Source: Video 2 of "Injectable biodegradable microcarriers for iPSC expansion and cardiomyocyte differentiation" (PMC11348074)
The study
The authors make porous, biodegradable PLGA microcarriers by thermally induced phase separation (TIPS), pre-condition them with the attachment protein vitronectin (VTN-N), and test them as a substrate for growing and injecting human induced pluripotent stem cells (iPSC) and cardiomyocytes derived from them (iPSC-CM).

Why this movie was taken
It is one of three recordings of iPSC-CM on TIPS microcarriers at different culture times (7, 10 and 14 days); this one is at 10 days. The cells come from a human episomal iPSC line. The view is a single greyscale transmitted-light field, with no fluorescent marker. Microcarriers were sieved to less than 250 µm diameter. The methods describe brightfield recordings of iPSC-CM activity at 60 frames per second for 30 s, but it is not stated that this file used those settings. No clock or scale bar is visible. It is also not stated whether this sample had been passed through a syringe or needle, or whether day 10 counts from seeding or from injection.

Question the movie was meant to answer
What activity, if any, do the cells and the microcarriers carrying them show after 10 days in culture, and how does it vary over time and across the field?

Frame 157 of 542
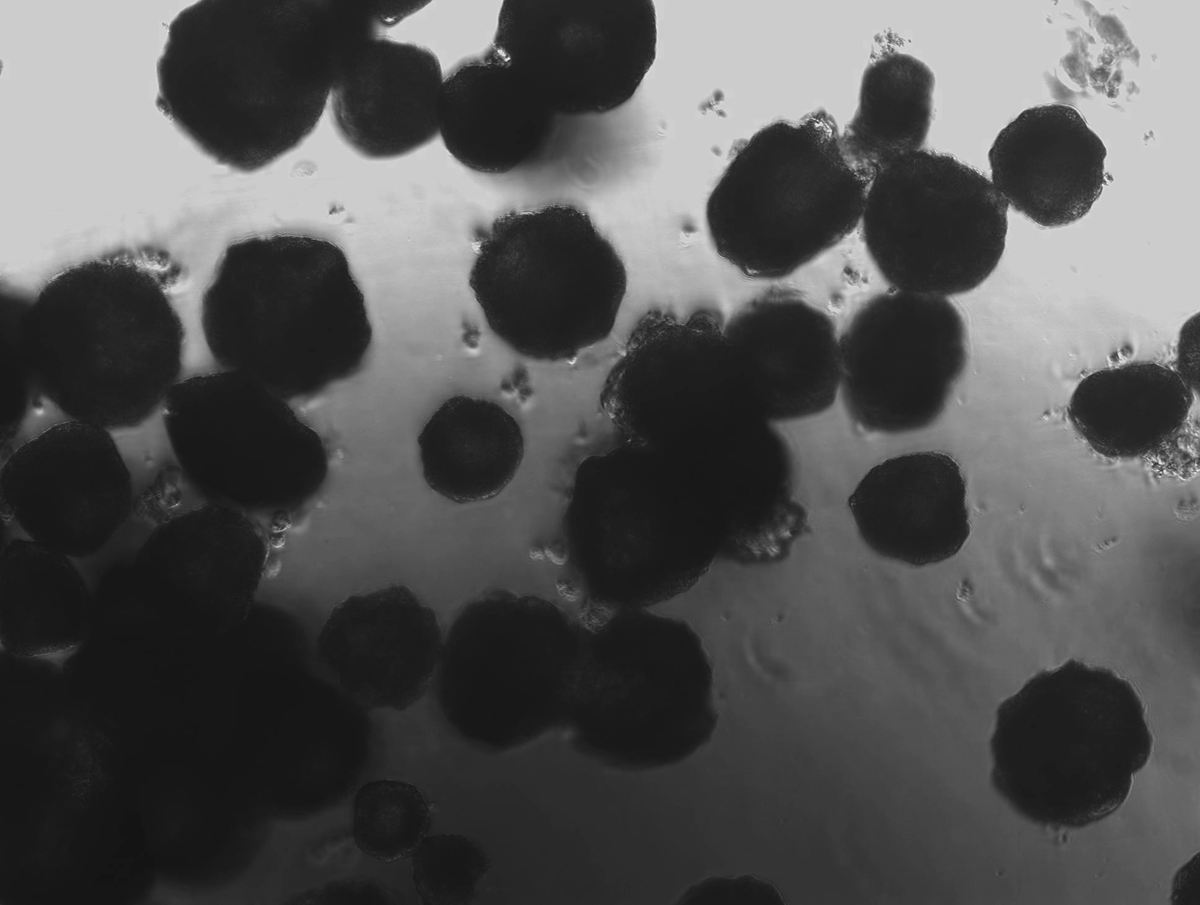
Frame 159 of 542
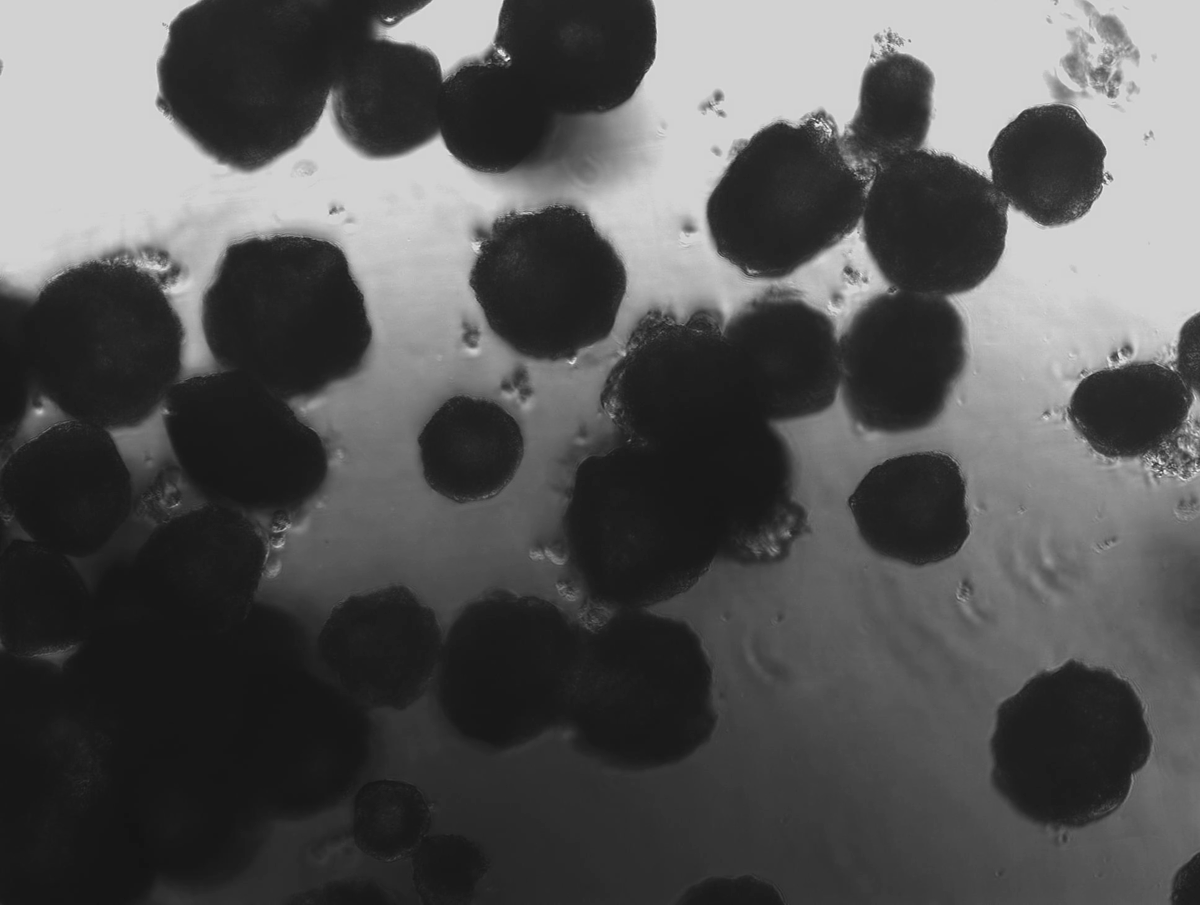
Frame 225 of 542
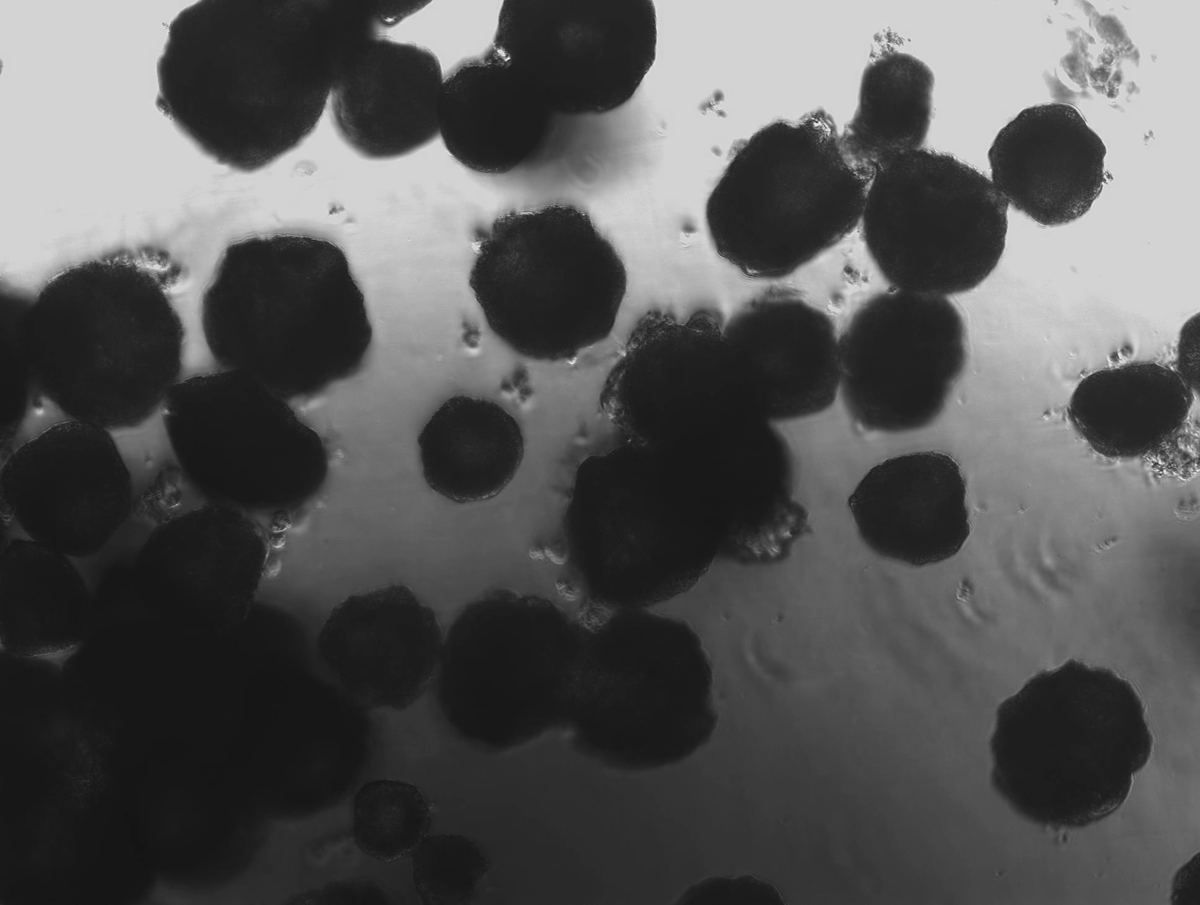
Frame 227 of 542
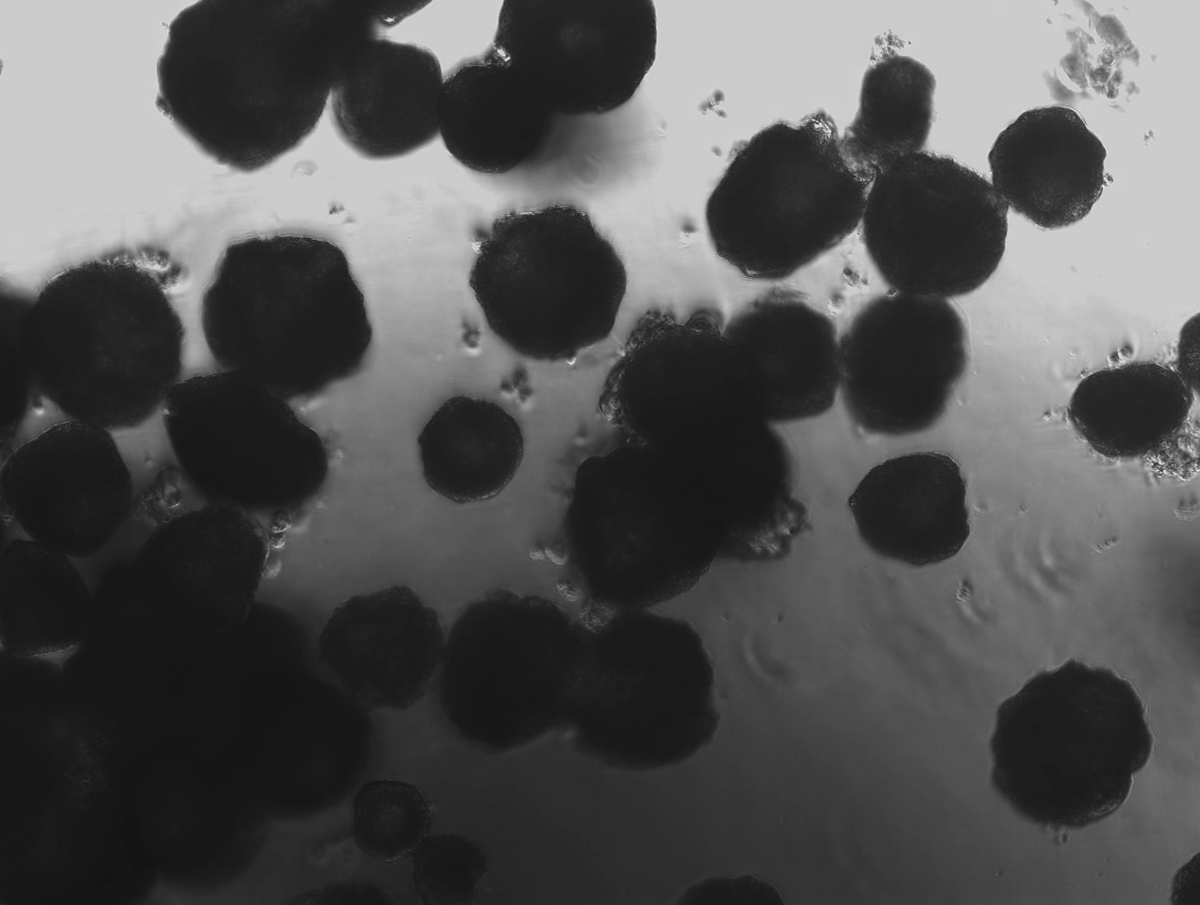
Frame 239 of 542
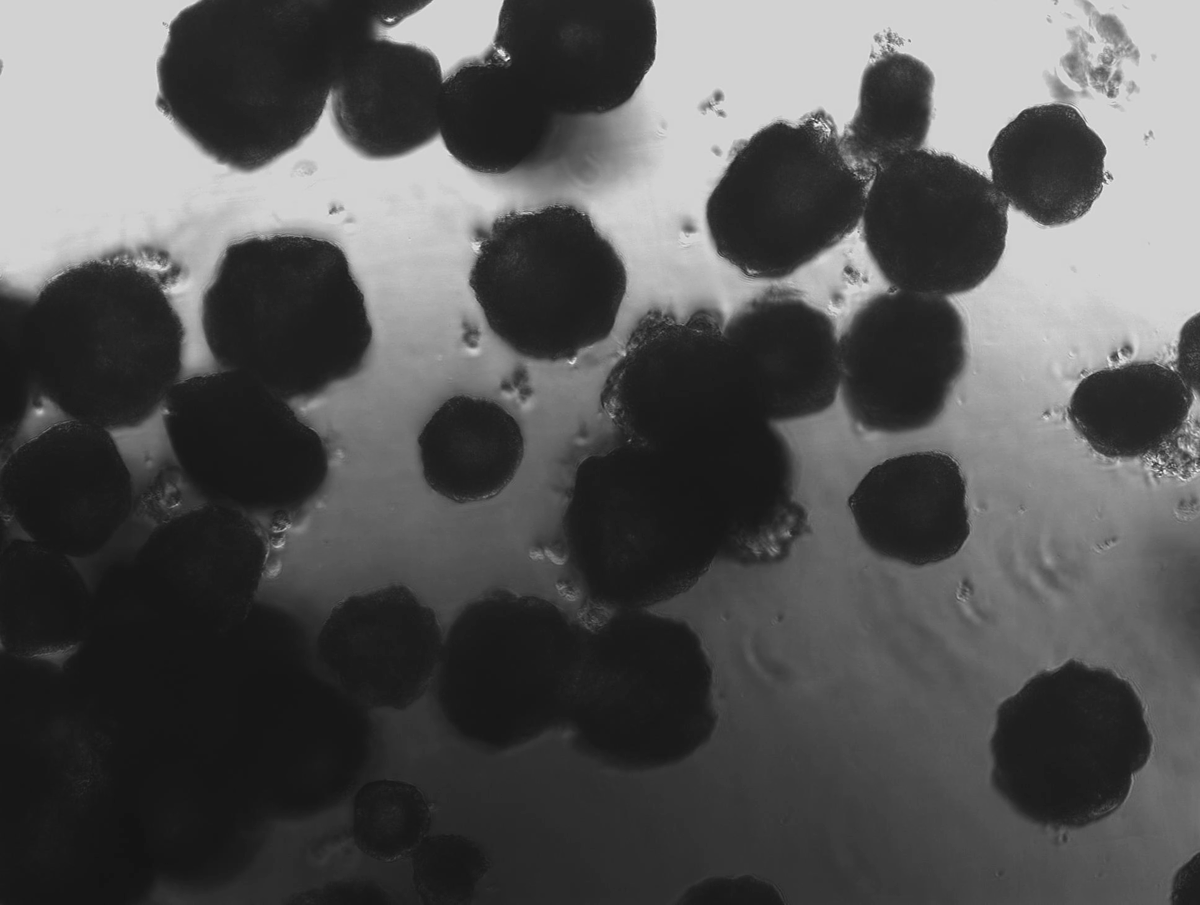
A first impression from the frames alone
Separately timed patches seem to speed up together, suggesting a shared modulator of rate. The recorded main cycles fall from 78 to 70, 62 and 56 frames. Over a similar period the left-edge carrier's intervals fall from about 57 (120-177) to 51, 50, 38 and 40, with 36 near frame 435. The bridge intervals go from about 86, if one twitch was hidden between 73 and 246, to 76 and 70. The proportional changes are similar, yet the phases stay unrelated, so one patch is unlikely to be pacing the others. A common influence on pacemaking, such as warming on the stage, light, pH or a diffusible signal, would change rate without locking phase. In the notes this is a passing remark, but across three tissues it is a separable hypothesis. Intervals are few, the bridge value assumes a missed twitch, and the left-edge carrier later becomes irregular (about 59, then 34).

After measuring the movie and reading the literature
Three heart-cell patches quicken; a fourth slows
In one movie, three of the four beating heart-cell patches whose rate could be followed quicken over the same middle stretch while the fourth slows, so one influence acting alike on the whole dish is unlikely, and separately wandering rhythms are the likelier but untested explanation.

Clumps of human heart cells on these carriers contract on their own. The first reader saw three clumps, not beating in step, all quicken through the middle of the film, and proposed a common influence on their pacemakers. Of four patches whose rate I could follow, three quicken there and one slows. The experiments that would identify a cause (logged temperature, shuttered light, longer recording) cannot be run on this file.

The quickening is partly as described. The main tissue goes 73, 66, 77, 70, 62, 56, 57, 66 frames between beats, so the reported fall is genuine but is one limb of a rise and fall. The left-edge carrier shortens from about 55-61 to 38-40 frames, with one late interval of 55. The suspected hidden bridge twitch exists, near frame 152, but the bridge then shows one long pause of 95 frames and starts and ends near 73. Phases are unrelated. Main twitch width does not shrink with the interval, arguing against dropped frames.

The agreement of the three is not trivial. Correlations are 0.71 (main-bridge), 0.64 (main-left) and 0.44 (left-bridge); only the first survives circular shifting, and those tissues touch. Detrending leaves main-left at 0.22. Simulated drifting but independent oscillators match the trio in 1-6.5% of runs, which counts against pure chance, although the trio was chosen after viewing.

The test that matters most is a patch the reader did not use. Debris and two small carriers at lower left beat about every 26 frames between frames 140 and 280, then about every 38 between 280 and 450, while the three chosen patches shorten by 21-25% (the bridge has one early interval). I found no sign that this rhythm is passed on from the others, though its motion is small. This speaks against one influence acting alike everywhere. But its rate correlates negatively with main (-0.65) and bridge (-0.71) more strongly than shuffling predicts. The shuffle ignores drift and I picked the patch afterwards, so I read this as weak; it nevertheless keeps an opposite-sign or local influence open.

The ordinary account, inferred and not shown, is that each patch wanders at its own slow pace. Long-range correlated intervals are published for hiPSC-derived aggregates (PMC6403385), and independent beating of clusters and spheroids is published too. Video 1 also holds two unlocked rhythms but is too short for drift. The source paper plots only a mean frequency per sample. Seven to sixteen intervals per patch in one movie cannot settle more.

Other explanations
1. Dish-wide modulator acting alike on all patches (warming, light, pH): about 5%. For: three matching ratios; hiPSC-CM beat frequency rises with temperature (PMC10098744). Against: 1 of 4 patches slows. Rate ratios of 1.36-1.60 would need about 3-9 degrees C at assumed Q10 of 1.7-2.5; the clip is about 9 s if recorded at 60 fps, which is not stated.
2. Modulator with local reach or opposite sign in different tissue: about 10%. For: the lower-left anticorrelation. Against: post hoc, one movie, no known agent.
3. Local mechanical or electrical contact as the main cause of the main-bridge correlation: about 14%. For: they touch and move each other; the 95-frame bridge interval starts 4 frames after a main beat. Against: phase slips through a whole cycle, and main beats at nearly equal bridge phase (73.7 and 73.1 frames) went with different intervals (78 and 95). It cannot explain the left-edge carrier.
4. Uneven frame timing: under 3%. Main half-width stays 9.1-10.1 frames (r with interval -0.14), and a frame-clock error could not slow one patch while quickening others.
5. Flicker or drift producing the beats: excluded at the left edge; intensity and displacement agree within 0.3 frame.

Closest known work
Nearest: PMC6403385 (opened, passages): hiPSC-CM aggregates show long-range correlated interbeat intervals near 36 C. Same: slow intrinsic wandering of rate. Differs: electrodes, long records, no comparison of drift between neighbours.
PMC13405318 (opened, passages): cardiomyocyte clusters form local synchronous subgroups; clusters with unstable rhythm act as independent oscillators. Same: several rhythms in one field by video. Differs: synchrony, not rate drift; no microcarriers.
PMC8313529 (opened, passages): two cardiac spheroids beat at 0.86 and 1.54 Hz with phase overtaking until mechanically coupled. Differs: imposed compression.
PMC9541716 (opened, passages): power-law beat-rate variability in murine cultures; stretch transiently raises rate.
PMC10098744 (opened, passages): frequency rises with temperature; bears on warming only.
PMC12900431 (abstract opening only): phase resetting in hiPSC-CM spheroids.
Left as new: only the microcarrier setting and the unexplained opposite drift of one patch, in one movie.

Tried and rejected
Blind intensity peak-finding on the left edge first took the wrong polarity; upstroke detection replaced it. Removing main motion from the bridge by regression left false events in some tiles; I kept times seen in all four tiles except the first beat, which only two caught (1.7 and 3.8). Lower-left as transmitted beats: mean deflections after main, left and bridge beats (at most 0.13) lie below the random 95% level (0.17 and 0.22), but that null used a slightly more generous statistic (range, not peak above baseline), so small leakage is not excluded. Right and bottom-right carriers move about 0.05-0.1 pixel at main beats, taken as passive. An upper-right debris rhythm was too mixed with main motion to use. No search found a report of unlocked patches sharing a rate drift.

